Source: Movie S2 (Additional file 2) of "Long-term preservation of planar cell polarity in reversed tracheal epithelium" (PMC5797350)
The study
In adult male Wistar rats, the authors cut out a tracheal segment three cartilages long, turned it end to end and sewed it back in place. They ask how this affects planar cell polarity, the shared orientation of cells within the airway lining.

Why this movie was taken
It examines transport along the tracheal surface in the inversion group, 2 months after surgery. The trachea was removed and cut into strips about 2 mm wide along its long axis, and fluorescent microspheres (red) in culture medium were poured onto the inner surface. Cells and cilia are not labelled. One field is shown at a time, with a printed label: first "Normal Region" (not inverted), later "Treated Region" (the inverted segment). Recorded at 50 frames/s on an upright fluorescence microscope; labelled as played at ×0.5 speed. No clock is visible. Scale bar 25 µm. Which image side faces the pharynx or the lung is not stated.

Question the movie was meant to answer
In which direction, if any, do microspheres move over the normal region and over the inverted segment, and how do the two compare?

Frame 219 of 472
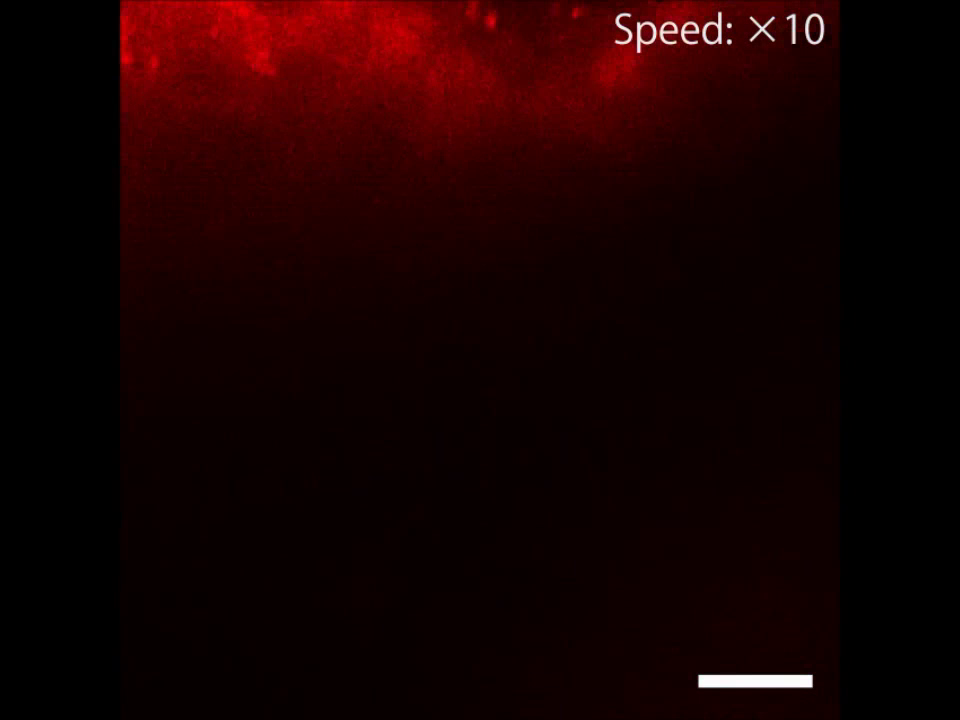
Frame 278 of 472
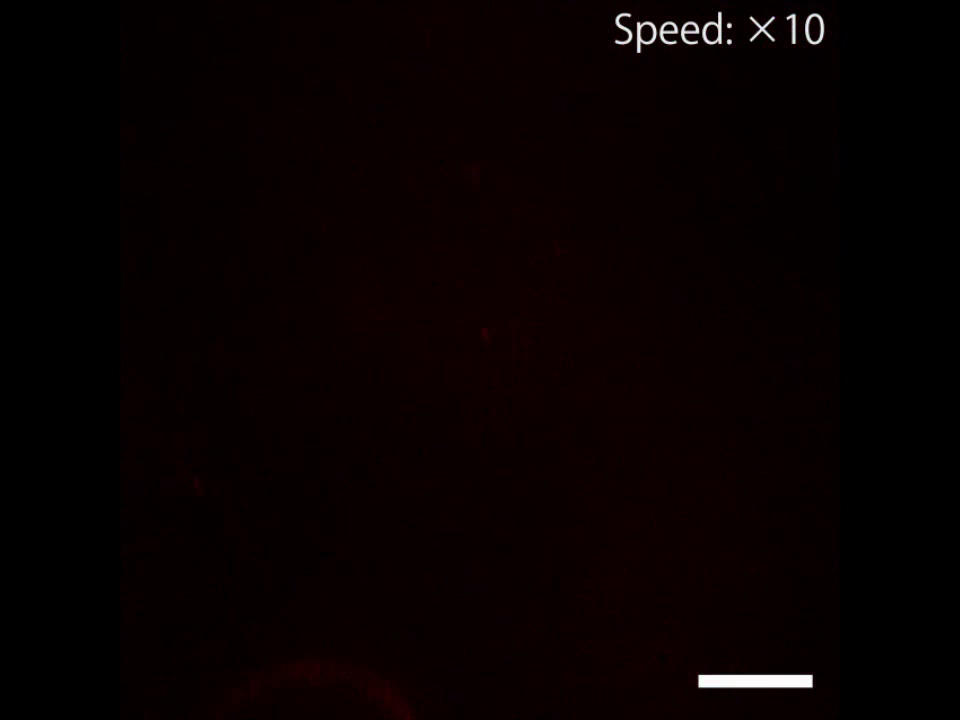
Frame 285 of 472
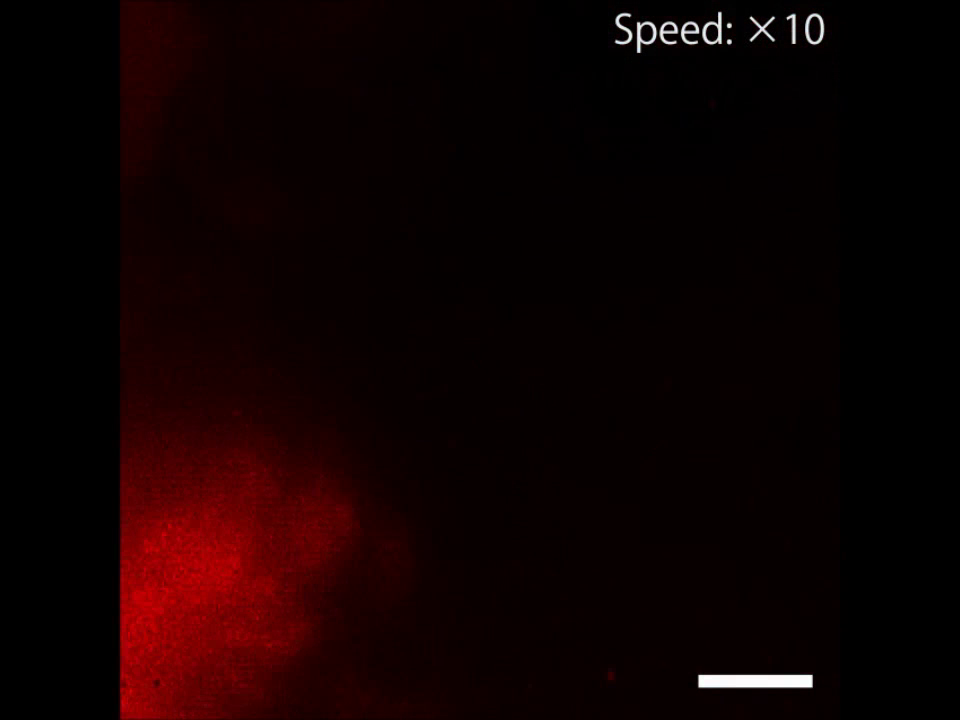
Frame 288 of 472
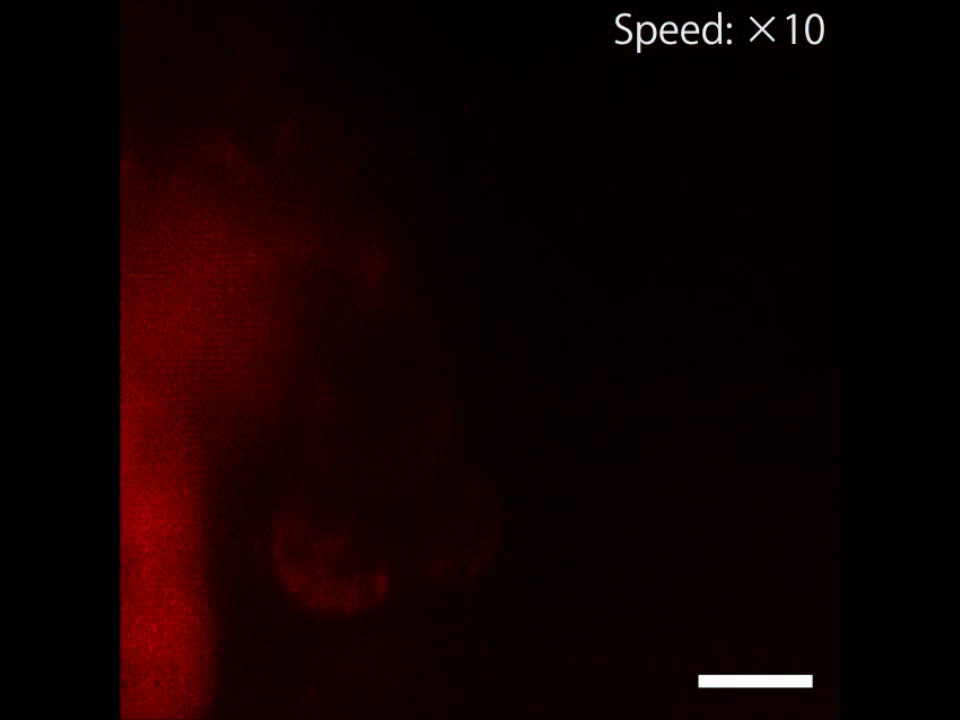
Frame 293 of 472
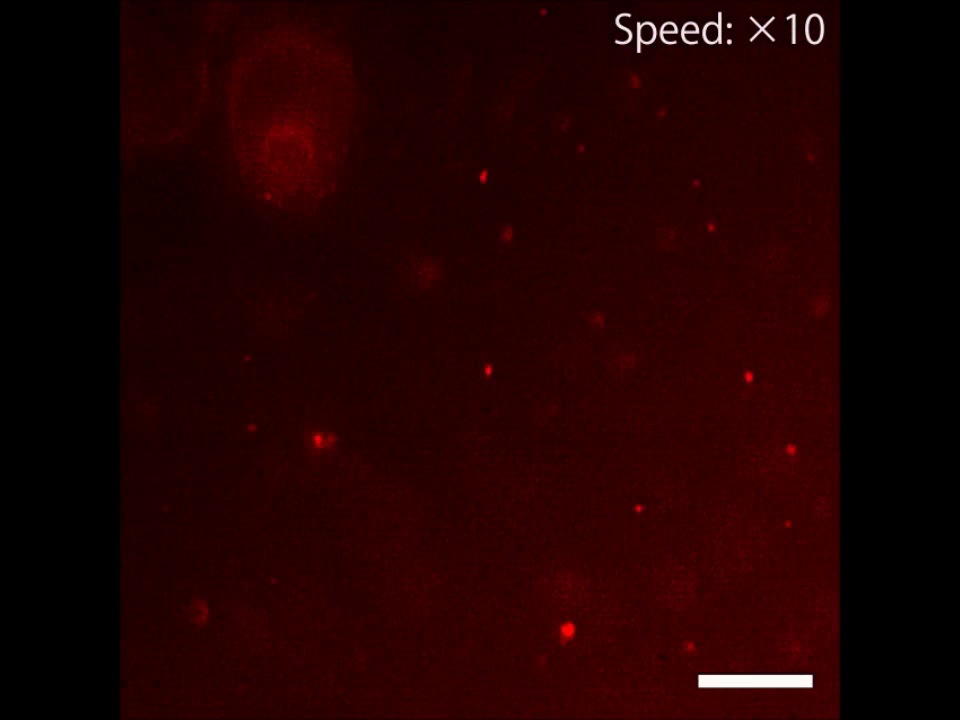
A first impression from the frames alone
Broad nearly still zone between opposed flows, with weak creep toward the graft side. Seen: over a long stretch most matched microspheres keep pace with the tissue, or creep by only a few µm/s at the resting patch, instead of separating by about 20 µm per step as in the normal region. Established: two flows leaving each other must have a point of zero surface flow between them. Inference: the width of this zone may report either how gradually polarity changes across the join or a belt of poorly ciliated healed epithelium. The creep runs the same way as graft flow, so this patch may lie just on the graft side of the zero point. Sticking to mucus could also explain it.

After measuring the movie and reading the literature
Slow-flow patch near a reversed windpipe join
In one held view of one rat windpipe, 19 of 31 followed beads drift slowly towards the graft side while beads over the normal lining and the reversed graft race in opposite directions, but the movie cannot say whether scar, missing cilia, mixed cilia or the unavoidable null between two flows makes this patch slow.

Three tests that would decide the cause could not be run: cilia are unlabelled, the suture line is unmarked, and no matched view at a non-reversed join was identified. The word "broad" also failed. Frames 294-305 contain no co-moving bead population, neighbouring beads there move in different directions, and 278-291 is mostly dark or debris.

Cilia in a windpipe normally sweep fluid towards the throat. In this rat a segment was cut out, turned round and sewn back. Beads over the normal lining move up the image at about 55 um/s, and over the reversed segment down at about 89 um/s. Between them the camera travels at high playback speed and pauses once beyond a deep cleft.

That one held view is slow. At frames 235-256, 31 right-side beads can be followed for four or more frames, against 0-5 when frames are shuffled, 7 in the fast normal field and 1 in another held field. Of the 31, 19 drift down, the graft-flow direction, 5 go up and 7 are near zero. Later tracks are nearly even (7 of 13 down). Median speed is about 5 um/s if the x10 label is right, or 10 um/s if the step is half as long; two calibration fields disagree. Some of the early creep was tissue drift, and the corrected early subset is weak (8 of 12 down, but shuffles yield up to 6 tracks). Only 153 of 422 detections sit in such tracks. A search of the remainder found no coherent fast population (z=3.6), where the same search finds the normal flow at z=17.3. A fast minority is not excluded.

Seen, then: slow beads in one view of one animal. Why is untested. Two flows parting company must have a zero somewhere, so a slow place is expected. The paper's micrographs show raised bands at both joins in control and inverted animals, and its text says graft cilia near the joins beat almost uniformly. I therefore favour, without proof, healed or uneven lining near a sharp polarity border over a wide belt of changing polarity. A pocket or focus change could also make it slow.

The paper does not report this patch; all six figures were viewed and none maps flow or polarity across the join. The nearest other paper opened describes adjoining ciliated domains with differing microflows in brain ventricles. What is left is a modest, expected feature of opposed flows.

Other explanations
1. Plain null between two diverging flows with normal cilia up to a sharp polarity border (25%; can coexist with the above). For: opposed flows demand a zero; most tracks go graft-ward. Against: no sign change is sampled, and vertical speed has no consistent gradient across the field (top/bottom 0.8/4.9, 9.5/0.1, 10.1/5.1, 12.6/0.1, 3.6/0.8 px).
2. Geometry or focus: a pocket, a ridge's side, or a plane well above the cilia (20%). For: tissue is diffuse at 240-255 and sharper at 226 and 260; a large blurred bead drifts about 14 px/step. Against: the labelled fast fields are also focused in fluid above blurred tissue.
3. Gradual polarity change or mixed cilia across a belt (5%). For: 12 of 31 tracks are not downward and some wander. Against: the paper's statement on cilia near the joins.
4. All still beads stuck with normal flow above (<3%). Stuck beads exist at left; right-side beads move relative to tissue, and the fast-population search is negative, though 64% of detections are unassigned.
5. Video artefact such as frame repeats (<3%): hold frame differences 1.2-4.9 against <0.75 for true repeats, and shuffling abolishes most tracks.

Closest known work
PMC5797350 (opened): same tissue and movie; opposed transport and preserved polarity, but not this patch. Its refs 28 and 29 are dog and rabbit reversed-trachea studies with lung-ward mucus in the inverted segments (not opened). PMC11870595 (preprint, opened by keyword) is the nearest other paper: in mouse brain ventricles, neighbouring domains of ciliated cells with different beat orientation produce local bead microflows that differ in direction; same kind of adjoining-flow idea, but natural domains, another organ, no graft and no reported slow belt at a surgical join. PMC7242329 and PMC8959816 (search openings only): hydrodynamic ordering of airway cilia; regional clearance with ciliation. What is left as new: only a slow bead patch between the two opposed fields of a reversed tracheal graft, in one view. Six searches returned no flow map across such a join.

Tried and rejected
Fixed (0,0) displacement peaks in dim frames were not taken as stillness, because they also occur in fast fields and the control movie. A low threshold flooded the treated field with noise and was discarded. Treating frames 328-346 as one x10 interval was wrong: the x10 label ends at 334 and the x0.5 label is on by 341. A first assumption of 0.17 s per step rested on the normal field alone; the treated field favours 0.33 s. The first track list did not subtract tissue drift, so its 86% downward figure was replaced by 19 of 31 in a check. Heavy low-pass registration at 293-306 was not trusted, since fixed illumination can dominate. One run returned nothing and was repeated in lighter form.

